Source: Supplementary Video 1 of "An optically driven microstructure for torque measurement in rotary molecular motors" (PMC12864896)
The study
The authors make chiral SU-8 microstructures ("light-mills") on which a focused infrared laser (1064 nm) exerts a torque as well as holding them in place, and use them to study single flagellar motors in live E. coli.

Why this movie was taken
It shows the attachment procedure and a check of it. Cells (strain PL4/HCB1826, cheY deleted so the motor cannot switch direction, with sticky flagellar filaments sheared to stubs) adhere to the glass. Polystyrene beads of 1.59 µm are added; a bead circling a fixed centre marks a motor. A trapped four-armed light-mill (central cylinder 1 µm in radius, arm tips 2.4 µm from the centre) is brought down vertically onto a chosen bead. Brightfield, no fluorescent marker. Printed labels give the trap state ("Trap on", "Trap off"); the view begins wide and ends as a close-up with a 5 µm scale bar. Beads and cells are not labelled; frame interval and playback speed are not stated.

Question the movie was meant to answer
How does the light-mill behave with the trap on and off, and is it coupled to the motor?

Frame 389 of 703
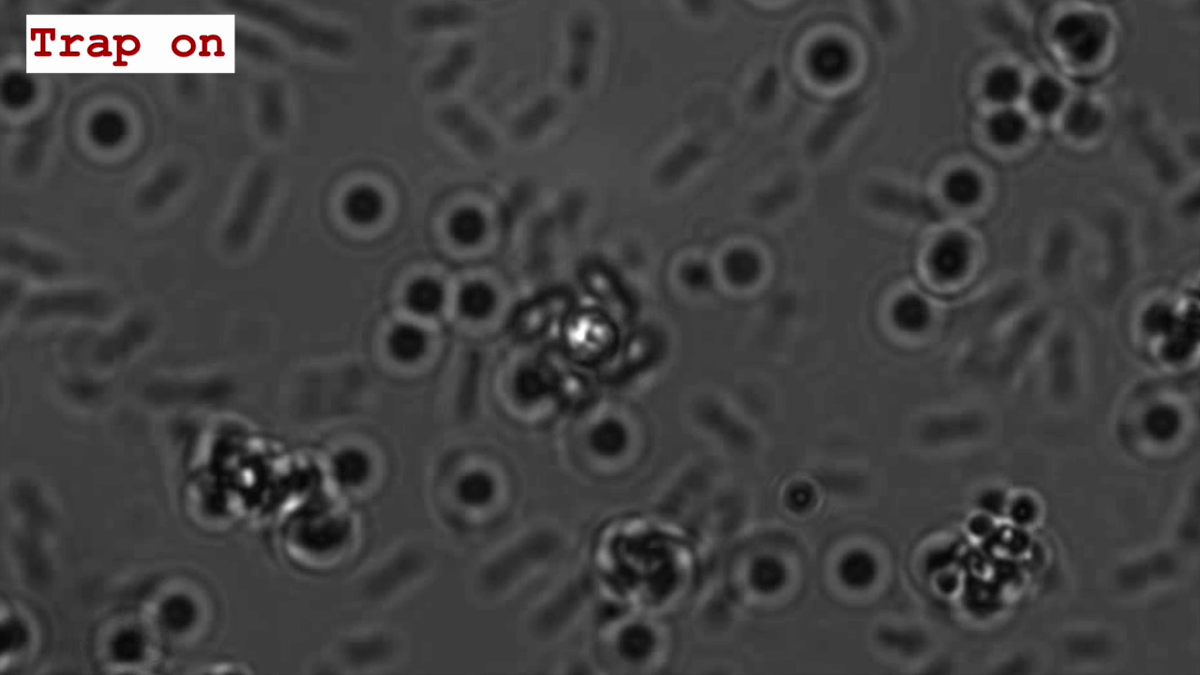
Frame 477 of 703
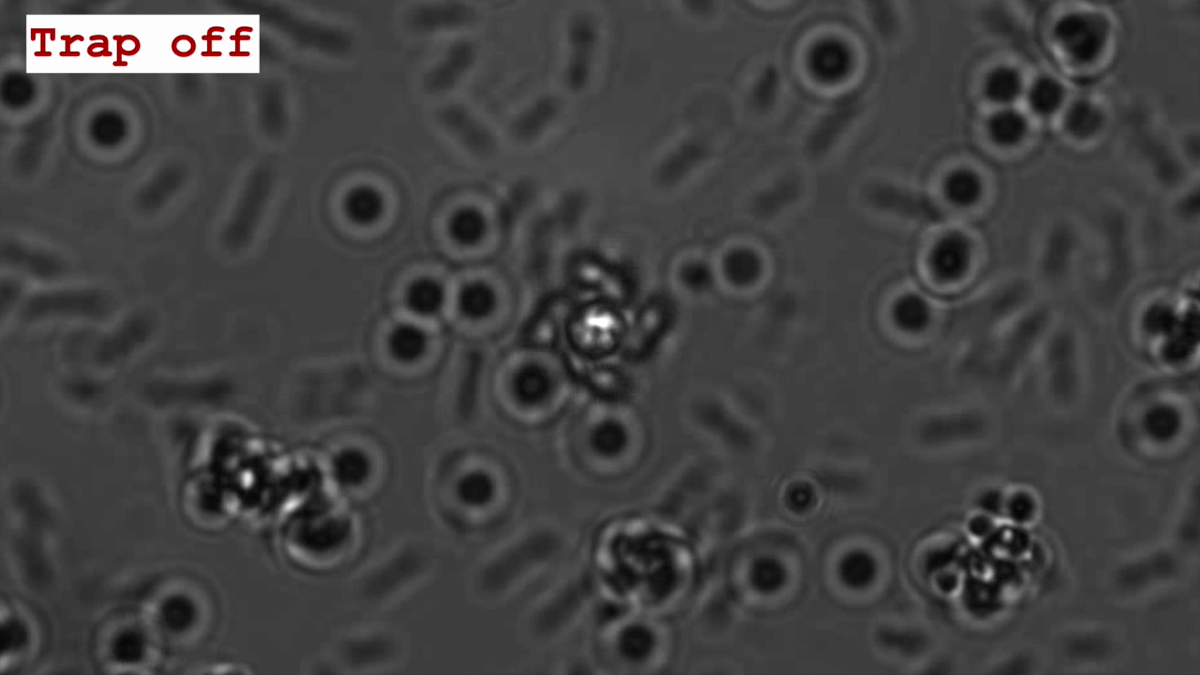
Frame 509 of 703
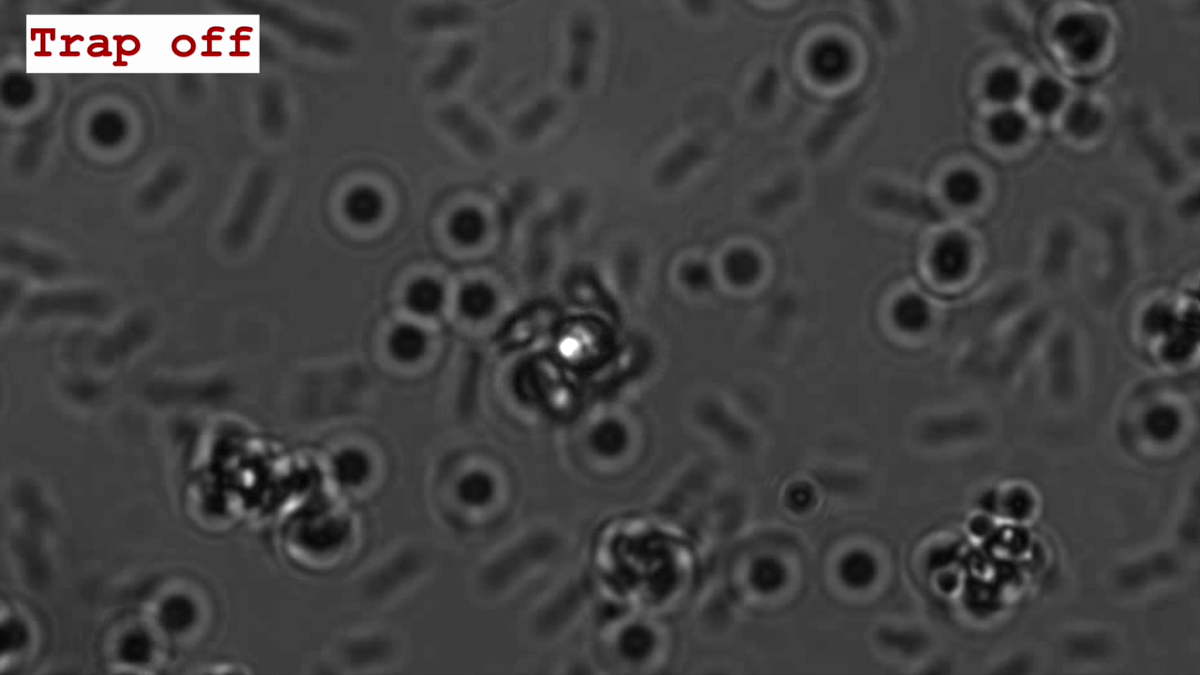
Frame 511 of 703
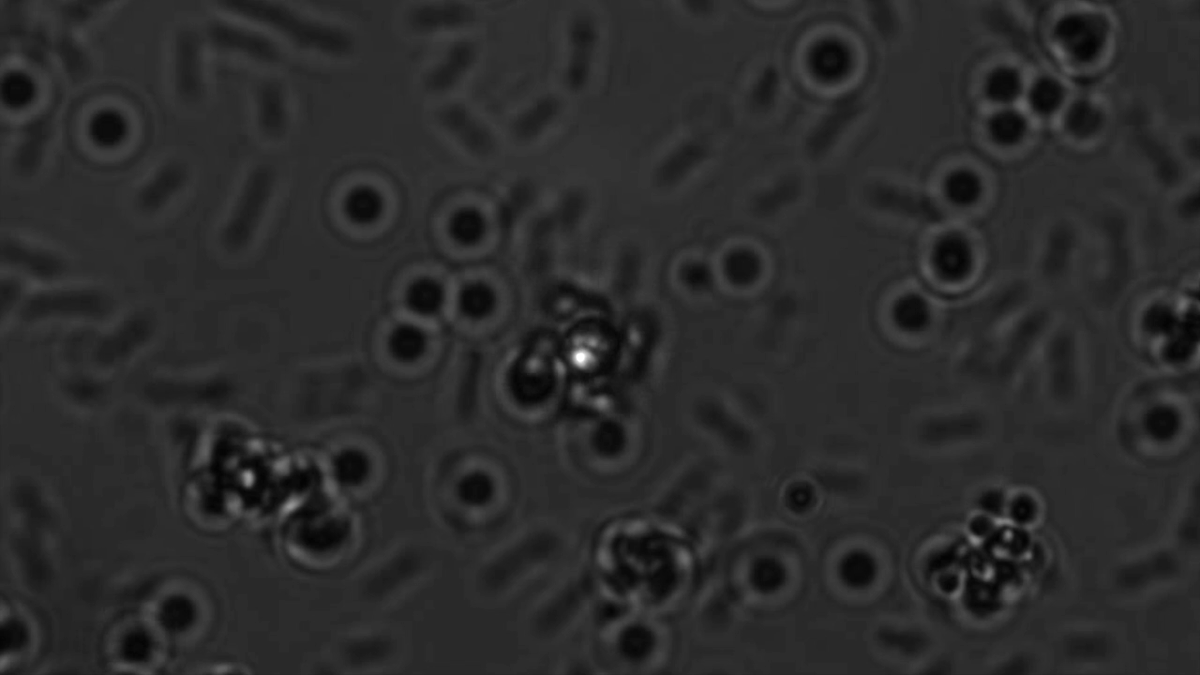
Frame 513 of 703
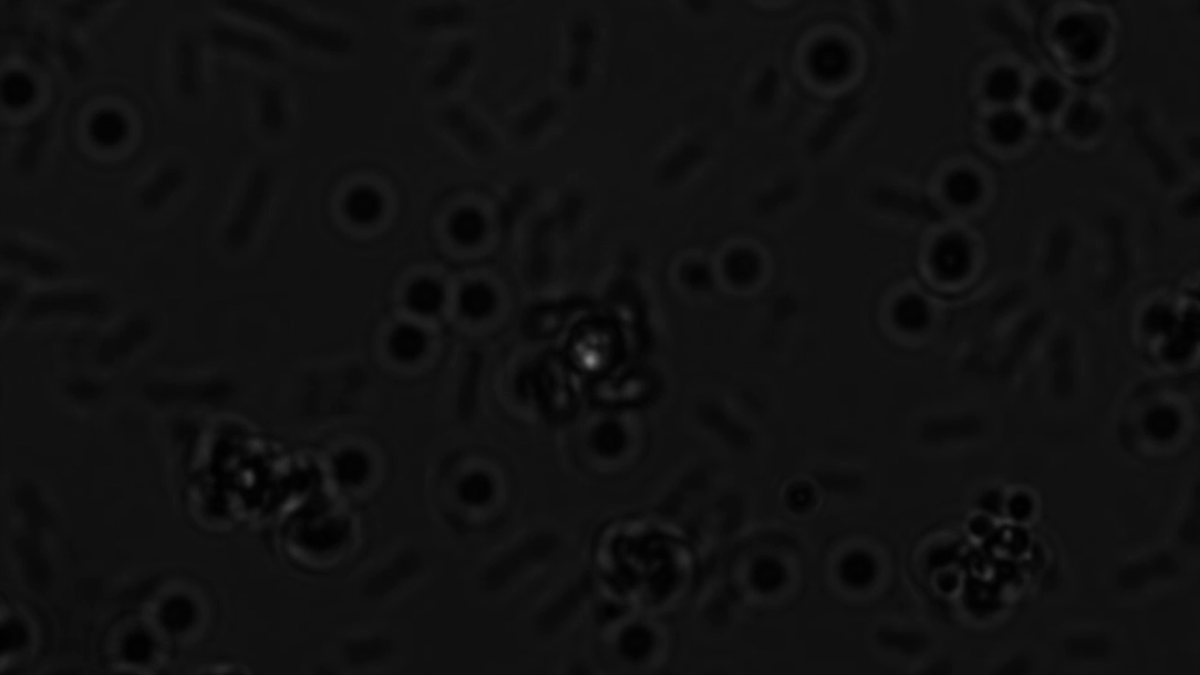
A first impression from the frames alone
Laser-to-motor balance differs about ninefold between the two clips on the simple reading, so laser power, coupling or hidden turns must differ. Seen: each clip contains a trapped coupled phase and a released phase, so their ratio does not depend on playback speed. In the wide view the trapped step is about 19° clockwise as displayed per two frames (then zero), against 33° counterclockwise when released. In the close-up it is about 70° clockwise against about 13° counterclockwise. The trapped/released ratios are therefore about 0.6 and 5, and slower playback cannot reconcile them. Inference: (a) laser power or height was changed between clips; (b) the motor weakened, for example by losing stators, while the laser torque did not; (c) the sampling hides whole turns. If only playback differs (22 versus 55 frames per loop), the two frame rates act as a vernier. A close-up step of 290° counterclockwise scales to about 725° per wide-view step, which would look nearly stationary, close to what the wide view shows just before release. Fast rotation in the motor's own direction would then be assisting the motor, not driving it backward. Sharp arms argue weakly against such fast spin unless exposure was short.

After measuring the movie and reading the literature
Laser outpulls bacterial motor more in second clip
On one micro-rotor stuck to one bacterial motor, laser-driven turning relative to motor-driven turning is about eight times faster in the second of two clips, most simply because the laser was stronger, but no power or timing record is available to prove that.

A light-mill glued to a flagellar motor feels two opposed torques: the motor turns it anticlockwise, the laser clockwise. The first reader noticed that two clips of one movie disagree about how strongly the laser wins. Everything here rests on one mill, one trapped and one released stretch per clip, and no power or timing record.

The numbers hold. In the wide view the coupled mill steps 19° clockwise trapped and 32° anticlockwise released; in the close-up, 70° clockwise and 13° anticlockwise. The ratios, 0.62 and 5.2, differ 8.4-fold (7.4-9.6), whatever the playback speed.

Four similar arms can alias by quarter turns, so I sought a mark repeating once per turn. The off-centre bright core supplies it. In the close-up only 70° clockwise organises the images (63 nm core offset against 2.5-6.3), in 3 of 3 twenty-frame subsets at the 99.9% level. Both released controls select their visible direction. The short wide trapped phase is weaker: 19° clockwise is favoured, but not after drift removal at that level, and some variants favour other branches. If it were really 109°, the contrast would shrink to 1.5-fold.

Physics favours 19°. The free mill turns 57° clockwise per step; correcting for drag and adding the motor predicts 19° clockwise. This is an angle average, however; with the paper's modulation the expected time average is 13-16°, less with slower pre-contact rates. So the balance supports the simple reading roughly, not exactly.

The assisting-rotation idea survives the first reader's vernier arithmetic, but predicts the wrong coupled rate, implies speeding up near the surface and contradicts the paper's stated handedness.

The close-up therefore needs about three to five times more optical torque relative to the motor. More laser power is simplest: the paper varies it, and Figures 3e and 4b show forward motion, stall and reversal as it rises. The wide mill even stands still for about 16 frames, as in a stall, though an editing hold is possible. Power alone does not explain the close-up's larger unevenness, so alignment may also have changed.

A weakened motor could also fit if frame intervals differed. Scatter of released steps gives similar torque in both clips (ratio 1.0, 95% 0.41-2.14), against the 0.2-0.3 required, but that check is good only to about twofold.

The contrast is seen; its cause is untested. The most likely cause is ordinary and its principle is already in the source paper.

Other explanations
(b) Motor weakened, laser unchanged: 9%. Needs motor torque 0.2-0.3 of the wide value and a longer frame interval. For: released step is 2.4 times smaller (2.2-2.6). Against: scatter of released steps gives torque 0.79 pN µm (0.56-1.2) in the close-up and 0.78 (0.43-1.77) wide; ratio 1.0, 95% 0.41-2.14. Weak: this check on the free mill gave 1.47 raw or 3.4 lag-corrected against about 1.75 expected, so it is good only to about twofold; extra noise biases it low, perhaps unequally.
(c) Hidden full turns assisting the motor: 4%. For: 289.7° times the released ratio is 701-724°, equivalent to -19 to +4°, so the vernier fits. Against: the free mill would then turn +302.6°, and free plus motor gives +302.5° (equivalent to -57.5°), not -19°; on lowering, the apparent rate goes from -58 to about -48°, slowing if CW but speeding up on this reading (power or focus may also have changed); the paper states the optical torque opposes the motor. Extra full turns clockwise are not excluded by images.
(d) Trap height, alignment or coupling as the main cause: 11%. For: larger modulation in the close-up; released orbit radius about 0.7 µm wide and 0.98 µm close-up. Not tested directly.
(e) Wide branch is -109°, so the puzzle is mostly aliasing: 8%. For: marker evidence is weak there, and the needed modulation (0.45-0.55) is nearer the close-up's. Against: optical torque would have to jump about threefold on contact (1.6 to 4.6-5.5 motor torques); the core marker favours -19°.

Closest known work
Nearest: PMC12864896 (source, opened): same assay; speed changes with power through stall to reverse. Left as new: only the unreported numerical contrast between two clips of its video.
PMC5339722 (opened at passages): E. coli motors under magnetic torque; uneven rotation, stall and forced backward rotation, most motors recovering, <10% incompletely. Same torque competition; differs in magnets.
PMC8163892 (opened at passages): electrorotation; stator binding slow at stall and boosted by forced rotation. Bears on rival (b).
PMC9426426 (not opened; abstract): stall torque by magnetic tweezers.
PMC25012 (Berry and Berg 1997): not in the open collection; known only from a reference list.

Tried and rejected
First wide tracking used a wrong centre; repeated around the bright core. Requests for intermediate even frames returned only kept odd frames, so aliasing could not be broken directly. Arm-identity correlation was too weak in the wide coupled phase. My first claim that torque balance settles the wide clip was narrowed: it compares an angle average with a time average. My first torque range for the wide released phase (0.8-1.2 pN µm) was too narrow; the bootstrap gives 0.43-1.77. Wide polar radii assumed 24 px/µm; bead spacing gives about 20; angles are unaffected.

